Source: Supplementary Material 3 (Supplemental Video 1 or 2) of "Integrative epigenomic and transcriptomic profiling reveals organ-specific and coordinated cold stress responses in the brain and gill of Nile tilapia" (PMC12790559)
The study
The authors expose juvenile tilapia to acute cold and profile gene expression and chromatin accessibility in brain and gill. As a side experiment, they test the tilapia ion channel gene trpv1 in cultured cells.

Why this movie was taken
It belongs to the calcium imaging test of that channel. The cells are human HEK293T stably expressing the calcium sensor GCaMP6s (green, brighter when intracellular calcium rises), transfected with either a negative control plasmid or tilapia trpv1. Neither the caption nor the frames say which of the two this file shows. Cells were imaged two days after transfection at 10 °C on a Zeiss Axio Observer Z1, one image every 5 s. The text cites the videos for baseline calcium activity; 0.5 µM capsaicin, a TRPV1 agonist, was also used in the experiment, but whether and when it is added in this file is not stated. Single panel, 60 frames; no clock or scale bar.

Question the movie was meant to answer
Does calcium in these cells change over time, and if so, in which cells and how?

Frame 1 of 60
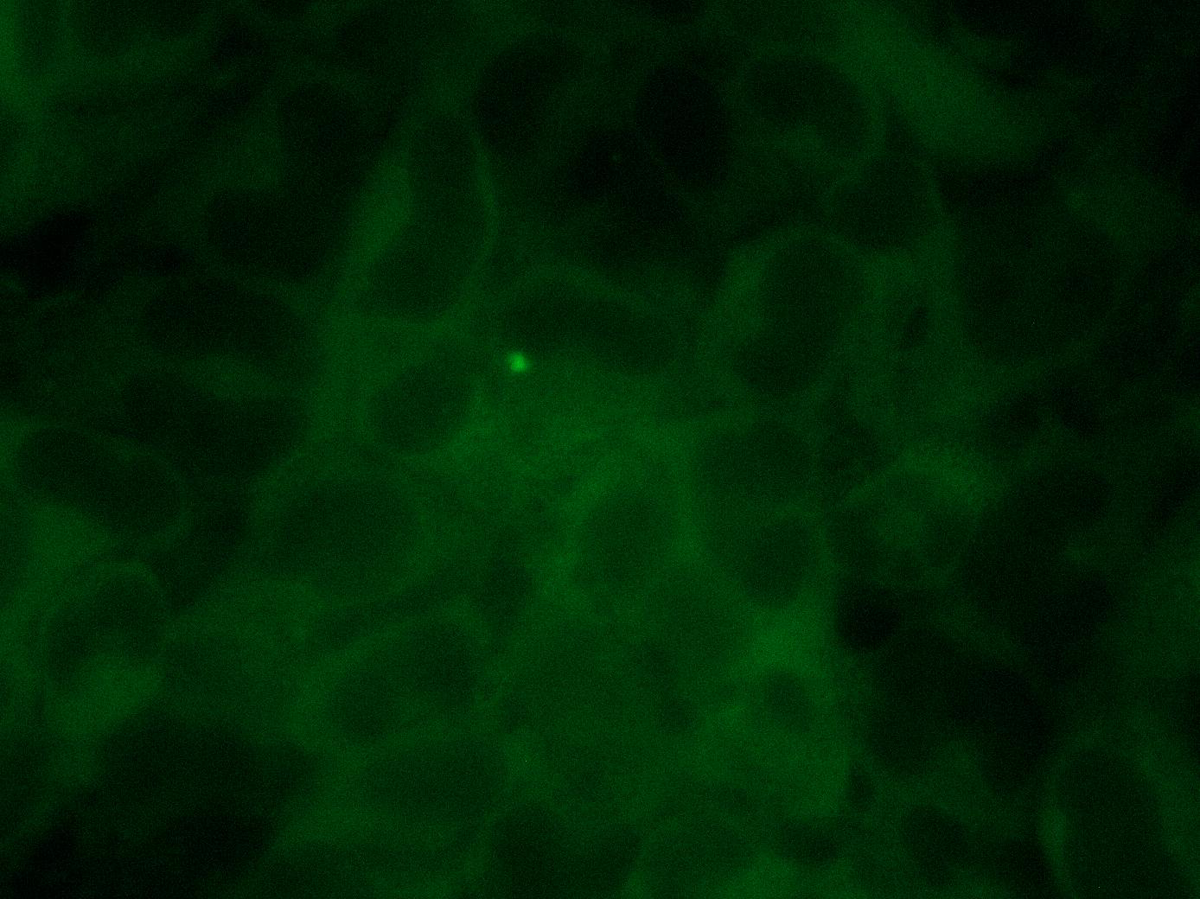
These HEK293T cells appear to be at or near resting calcium: GCaMP6s glows dimly through the cytoplasm of a nearly confluent layer, and no whole cell stands out as flooded with calcium. The sensor is a GFP joined to calmodulin and a calmodulin-binding peptide, and it brightens when calcium makes the two clasp. It is largely excluded from nuclei, so these appear as dark ovals ringed by cytoplasm.

Resting cells hold cytosolic calcium near 100 nM, roughly ten-thousandfold below the medium, using pumps in the plasma membrane and ER. TRPV1 is a cation channel that would let calcium down this gradient when it opens. Mammalian TRPV1 opens to heat and capsaicin, whereas zebrafish Trpv1 is heat-sensitive but largely capsaicin-insensitive, so the tilapia channel's behaviour at 10 °C cannot be assumed. Cold also slows pumps, so calcium could drift up or clear slowly without the channel.

Brightness differs modestly between neighbours, but one frame cannot separate calcium from sensor amount or cell thickness, especially with out-of-focus light. The single intense speck is far smaller than a cell, probably aggregated sensor or debris. Only change over time within individual cells will reveal calcium signalling, and the frame cannot show which plasmid they carry.

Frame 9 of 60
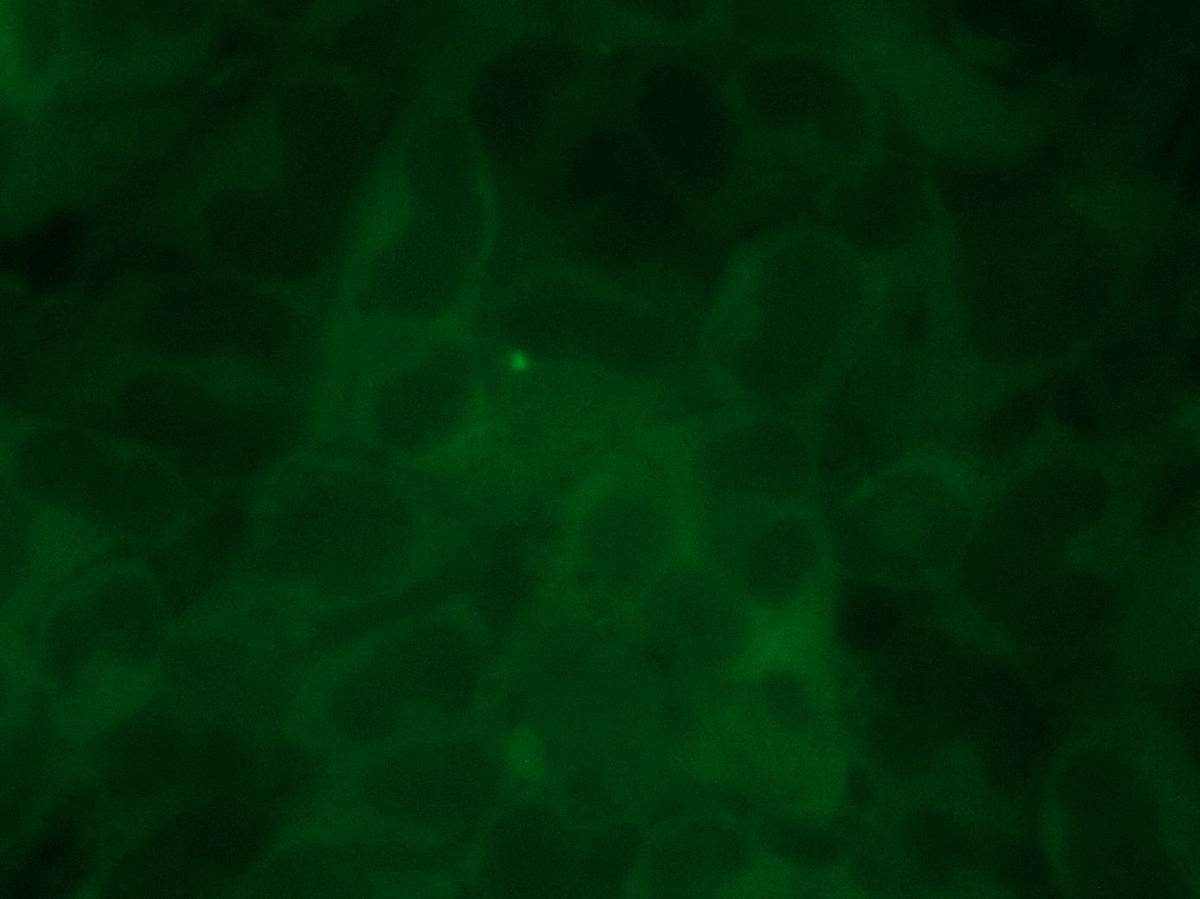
Most of these HEK293T cells hold calcium steady over these 40 s: no cell brightens as a whole, and no wave passes between neighbours. Contrast across the layer drops instead. The darkest gaps lighten most, the cytoplasm changes little and the intense speck fades. Calcium inside cells would not brighten the gaps between them, so a change in display level or background light, with some bleaching of the speck, is the likelier cause.

One local exception is a patch much smaller than a cell, low in the central cluster. Already faintly brighter than its surroundings at first, it gains slightly by about 20 s, slips back and rises again by 40 s, keeping its place and outline. It could be a calcium rise confined to a thin process or bleb, where a small volume would make a minor influx or release conspicuous. A bleb swelling into focus and bringing more sensor with it could look similar. One small site cannot implicate Trpv1, since HEK cells have their own calcium entry and release pathways.

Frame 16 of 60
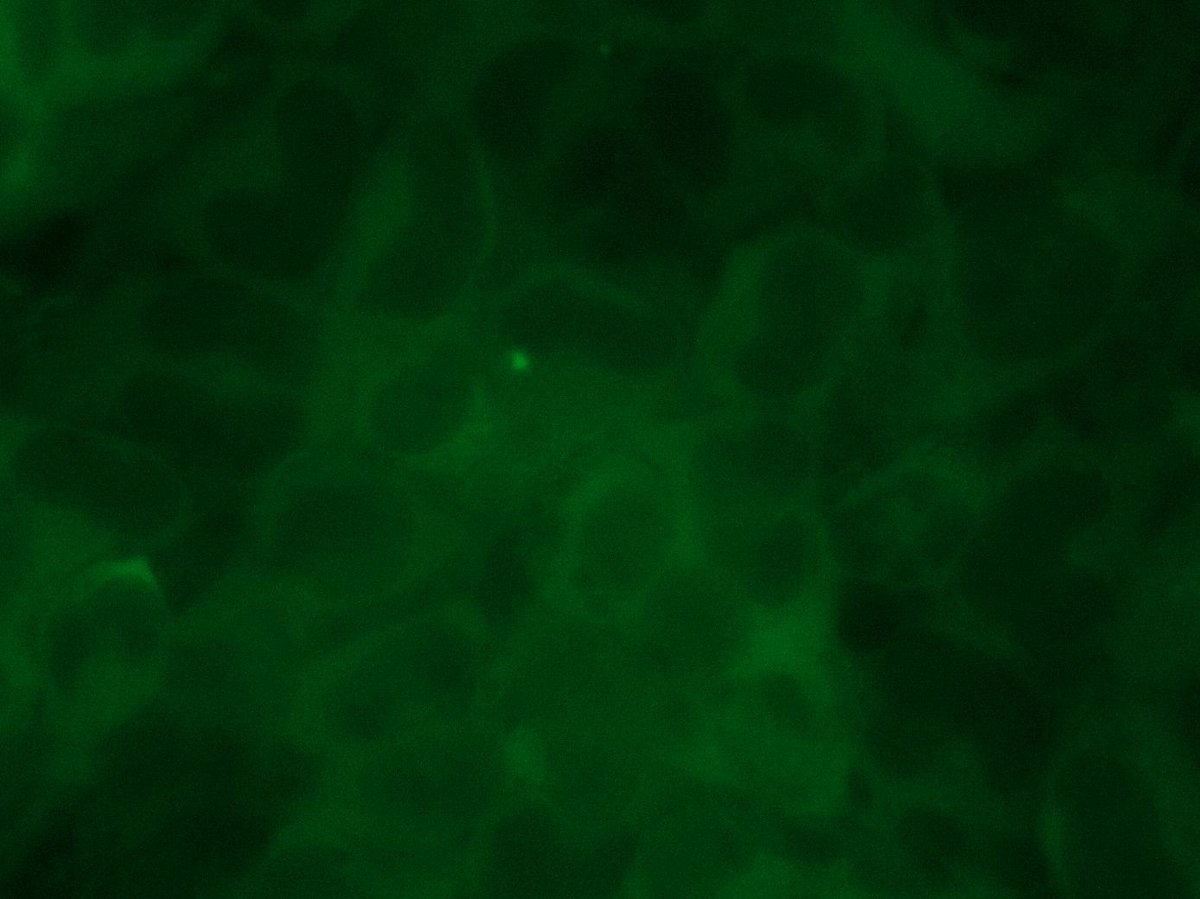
One HEK293T cell near the edge of the field has just raised calcium in a single corner of its cytoplasm. GCaMP6s brightens sharply within one 5 s step, in the thin cap between the nucleus and the cell border. The cell's outline was already visible there and barely changes, so a calcium rise is more likely than cytoplasm moving into focus. The cytoplasm on the other side of the nucleus shows no matching rise. Calcium has probably just entered through nearby plasma membrane channels or left the adjacent ER through IP3 receptors, with buffers and the nucleus slowing its spread. It could stay local or be the start of a whole-cell wave.

The earlier small patch keeps brightening for about 20 s, peaks and falls most of the way back within 15 s. Its outline holds throughout, so calcium rising and being cleared now fits better than a bleb moving.

Most other cells stay steady. At a far edge of the field, cytoplasm around a pair of nuclei begins to brighten slowly over the last 15 s, slightly ahead of the layer. This looks like sporadic activity rather than a shared response. Either plasmid could allow it.

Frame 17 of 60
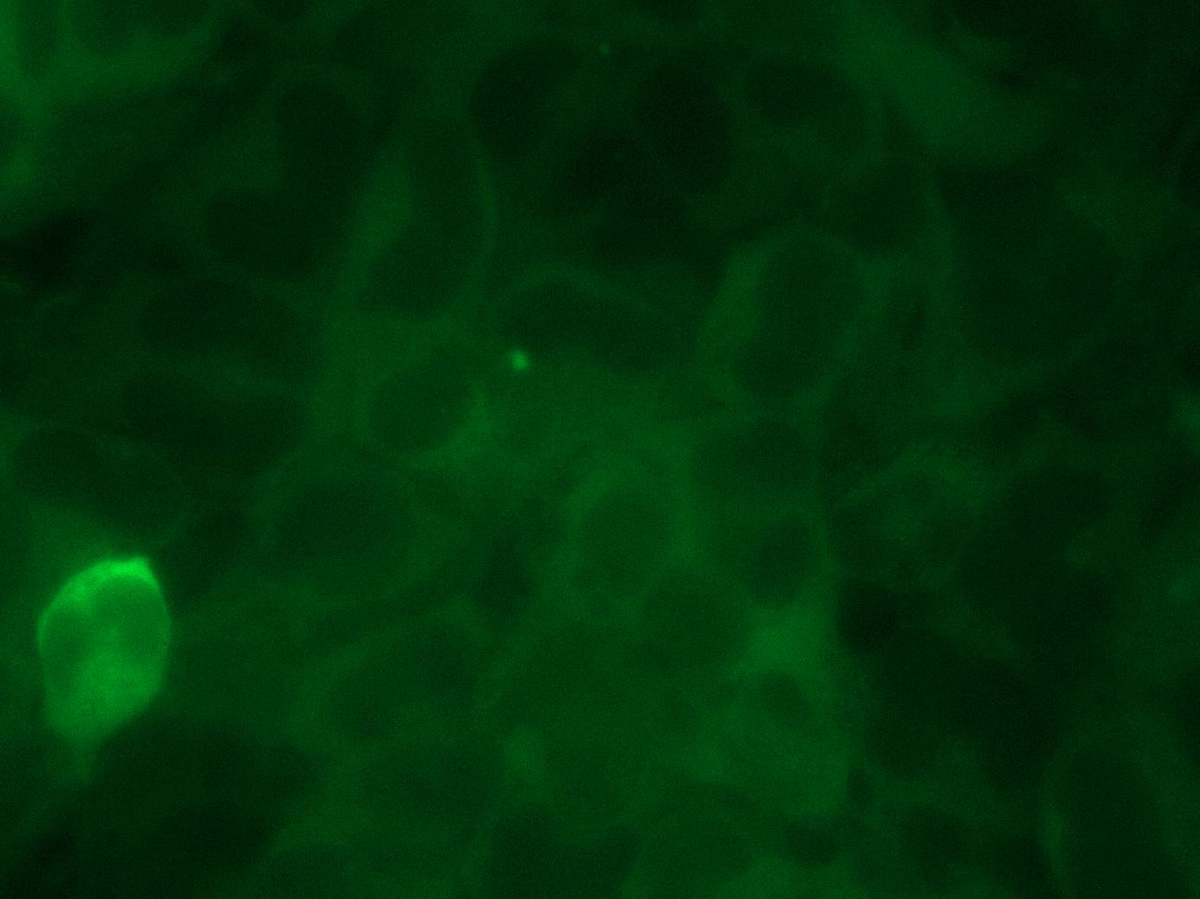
The local rise has grown into a whole-cell calcium flood: within one 5 s step, GCaMP6s brightens throughout this HEK293T cell, right to its far end. The cap where it began is still the brightest part and is itself brighter than before, so the original calcium has not simply spread out and diluted. More calcium must have been added. A likely route is regenerative release, in which calcium sensitises neighbouring IP3 receptors on the ER and each site triggers the next, but continued entry through plasma membrane channels would also fit. The nuclear area gains only about half as much as the cap, though about as much as the far end. The sensor is mostly kept out of the nucleus, so much of this light probably comes from cytoplasm above and below.

The cell keeps its shape and its sensor, which argues against gross rupture. Its neighbours show no comparable rise; the faint glow beside it may be scattered light. A stimulus triggering all cells together is therefore unlikely, though patchy transfection could make only some cells responsive.

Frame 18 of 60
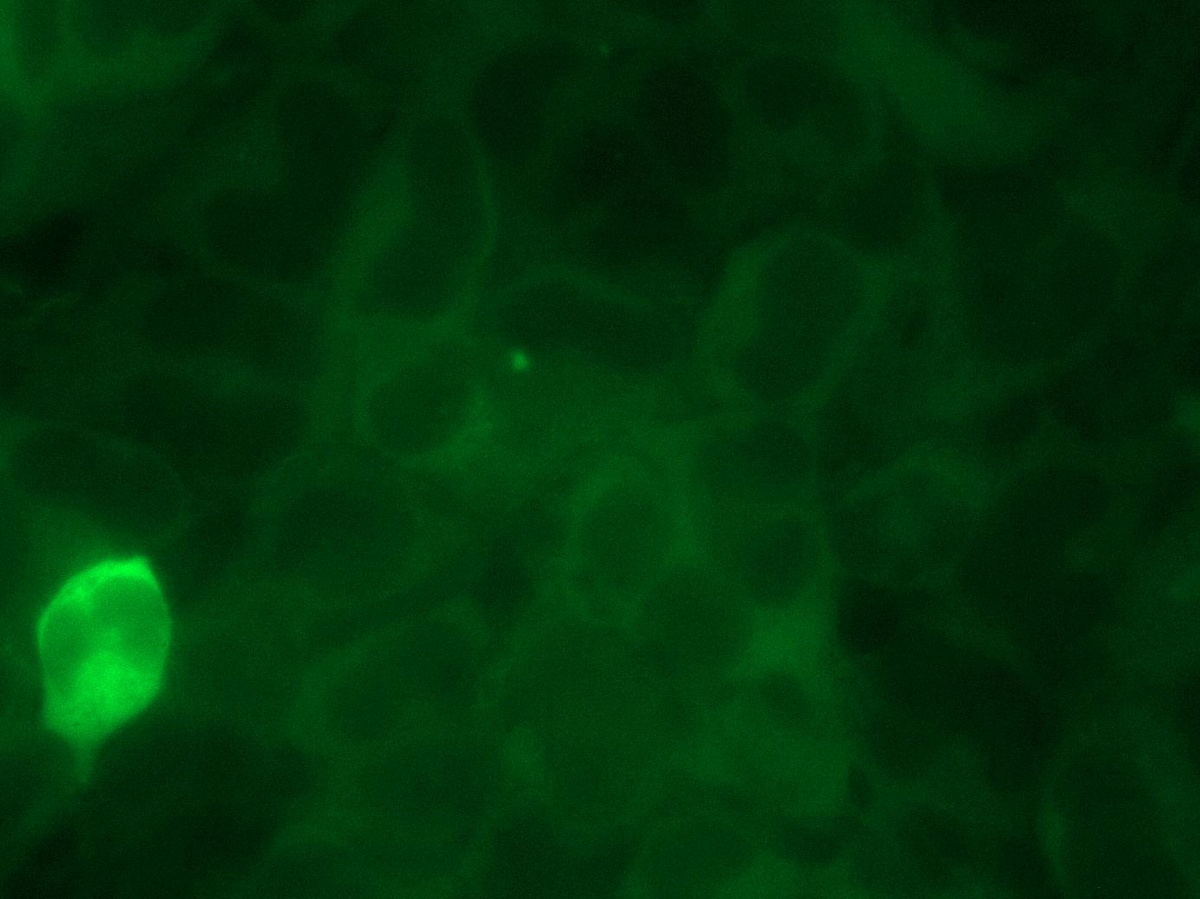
Calcium is still rising in the responding HEK293T cell and is now nearly even from end to end. The cytoplasm at the far end, which lagged 5 s ago, gains the most GCaMP6s signal and almost matches the cap where the rise began. The cap does not dim as the far end catches up, so calcium is still being added faster than pumps remove it, by ER release, entry from the medium or both. A cap nearing the sensor's ceiling would exaggerate this levelling.

The signal also reaches a thin tapering process at the far end, showing that it is continuous with this cytoplasm. The nuclear area brightens but stays dimmer, split into two lobes by a brighter strand, so the cell may have two nuclei or one folded one.

Filling the cell has taken about 10 s, slow for a calcium wave in warm cells. Cold-slowed channels and slow GCaMP6s binding probably both contribute. No neighbour floods. A cell in the upper layer, several cell widths away, lifts very slightly throughout its cytoplasm, too little yet to call a response.

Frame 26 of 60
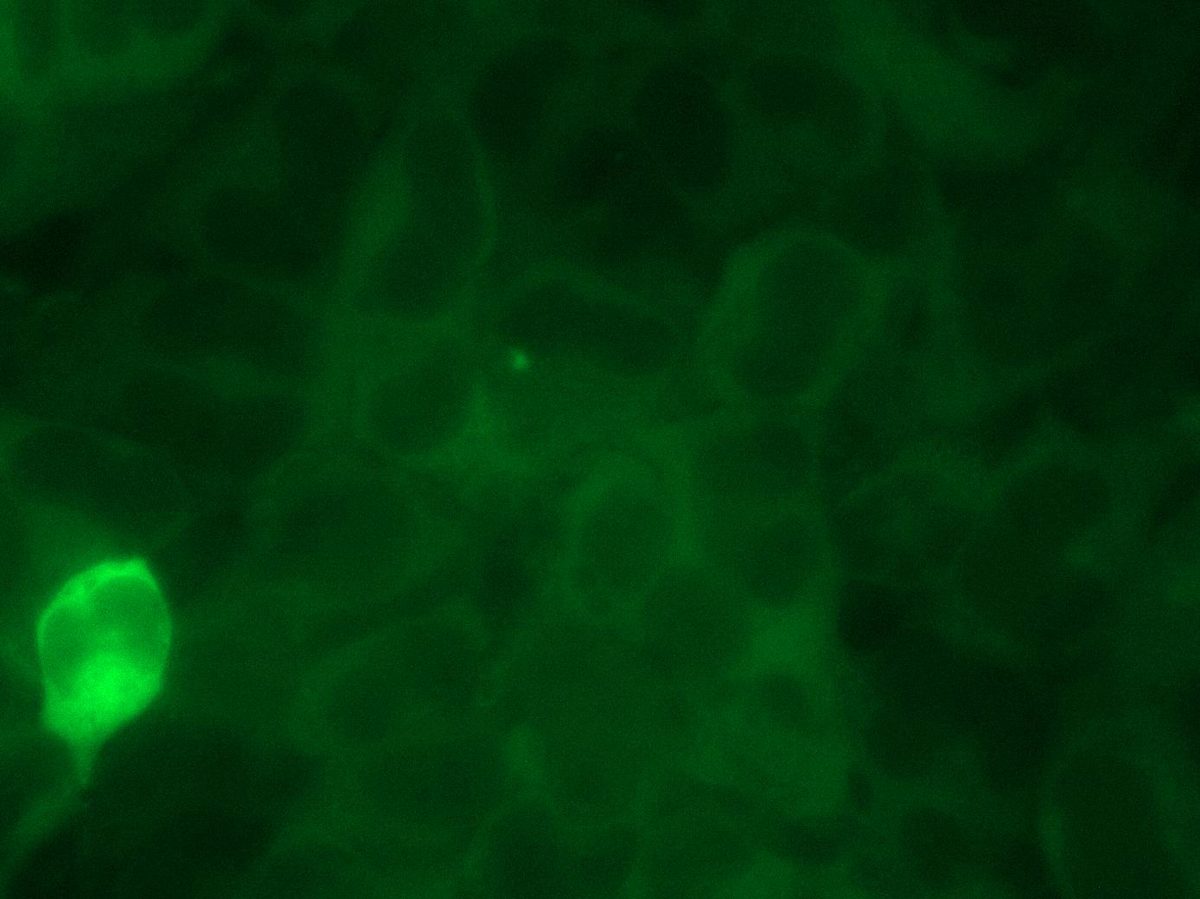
The responding HEK293T cell has reached its calcium peak and begun a slow decline. GCaMP6s peaks about 10–15 s into this interval, first in the cap and then in the far-end cytoplasm, and by 40 s each end has lost only about a sixth of its gain. The far end now outshines the cap where the rise began, probably because more cytoplasm and sensor lie there, so brightness cannot rank calcium between the two ends. The signal also strengthens along the thin process and in a faint strand beyond it, probably its continuation.

So slow a decline suggests that calcium supply nearly balances removal. Entry, store-operated or through Trpv1 if present, could supply it, and cold-slowed pumps could prolong it. A plateau does not prove entry, however: stimulated HEK293 cells without STIM1 and STIM2 show plateaus even when calcium flux across the plasma membrane is blocked (PMC12341962). Bleaching could add to the dimming.

A second cell responds weakly. The cell in the upper layer brightens by about a quarter within 10 s, on both sides of its nucleus, then eases back towards baseline by the end. Its outline holds and cells between show no travelling wave. It comes some 15 s after the first cell's onset, so a diffusing messenger such as ATP, or chance, could explain the timing.

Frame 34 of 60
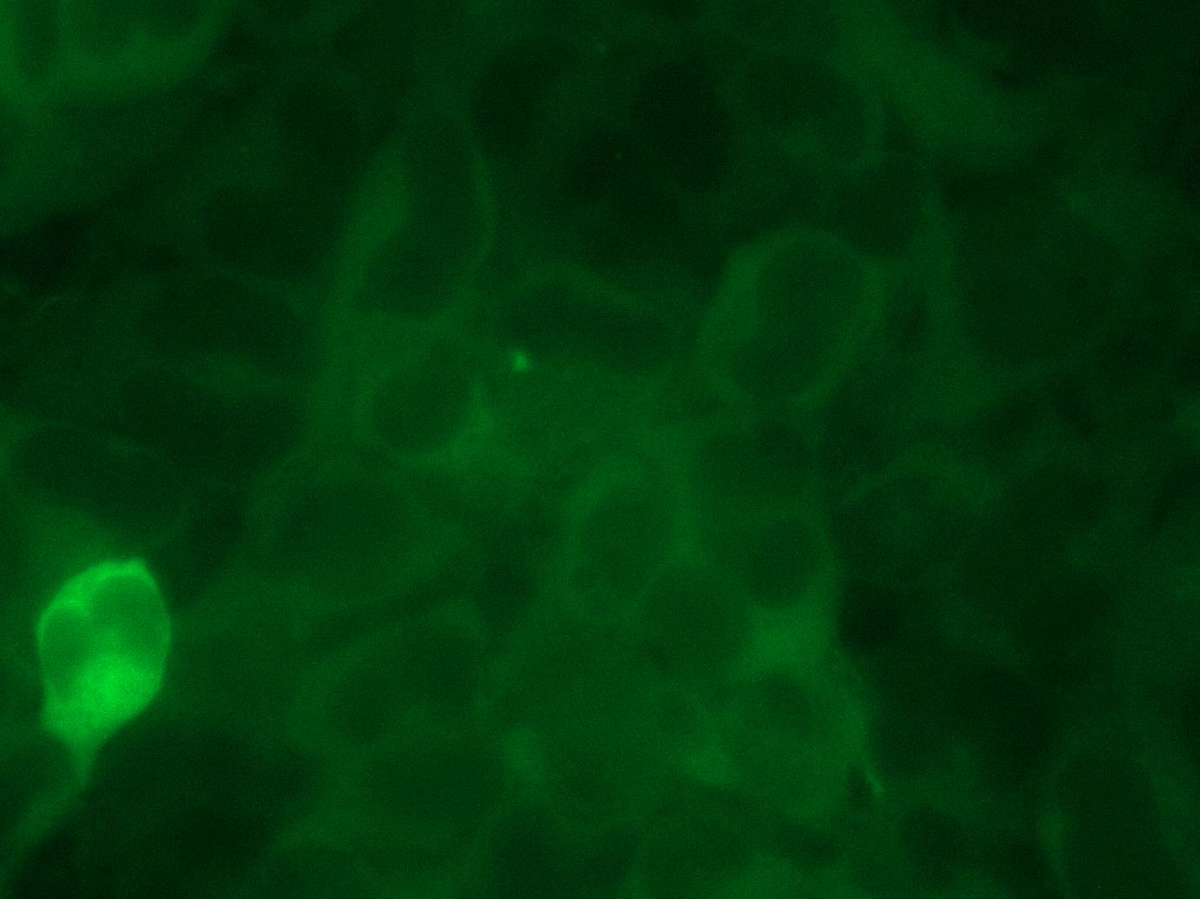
The responding HEK293T cell is now slowly clearing its calcium: over 40 s, GCaMP6s dims gradually at both ends and over the nuclear area, yet 90 s after onset it is still far above neighbouring cells. Flooding took only seconds, so removal is much slower than supply was. Plasma membrane and ER pumps, probably slowed by cold, now slightly outpace any remaining entry or release. Neighbouring cells do not dim at all, so uniform bleaching cannot explain the fall, although calcium-bound sensor absorbs more light and can bleach faster. The cell's shape and thin process persist, so it is neither visibly rupturing nor losing its sensor wholesale.

In the lower central cluster, the small patch that flared at about 60 s brightens again midway through the interval, in the same place. A second patch nearby follows, and then a thin sliver at a cell border. The field does not drift and most outlines nearby hold, so small repeated calcium rises in processes or blebs are the likelier reading, with local membrane movement still possible at the sliver. No second cell floods, so the large response remains confined to one cell.

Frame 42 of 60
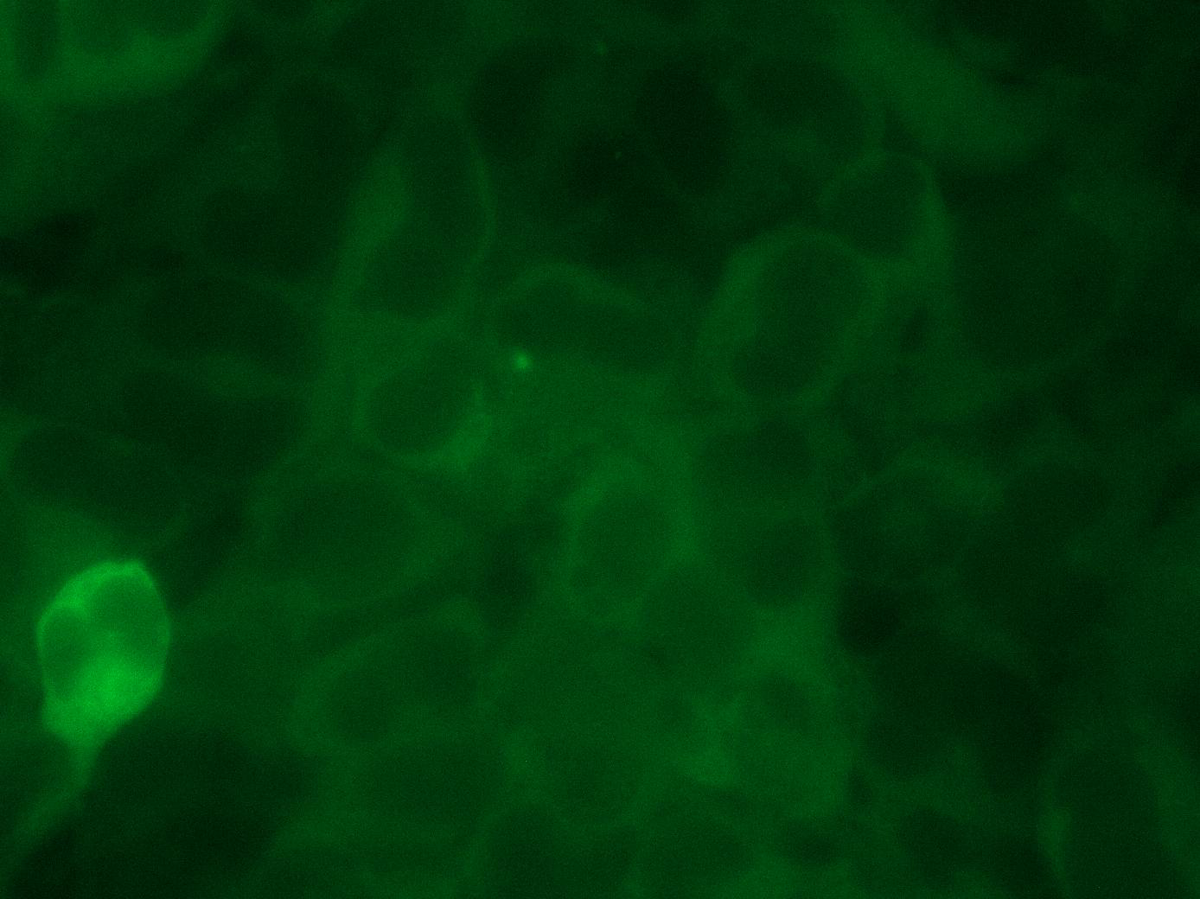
The responding HEK293T cell keeps clearing its calcium slowly, with no second surge. GCaMP6s dims in the cap, far-end cytoplasm and nuclear area alike, and about 105 s after its peak the cell has lost roughly half of its gain, yet it still far outshines its neighbours. The absence of visible repeat spikes makes this look like one prolonged transient rather than an oscillation. Pumps probably outpace a small remaining supply, though calcium-bound sensor bleaching could add to the dimming. The fall alone cannot reveal whether the calcium came from the ER or the medium.

In the lower central cluster, the sliver at the cell border disappears within about 30 s. The small patches fade, but one of them flares again in the last 5 s, which fits repeated local calcium rises. Farther up the layer, several cells brighten weakly and slowly, most clearly in the rim around a rounded nucleus. Their outlines stay in place to within a fraction of a micrometre or so, making small calcium rises likelier than refocusing. The edge cytoplasm around paired nuclei also gains slightly. No second cell floods.

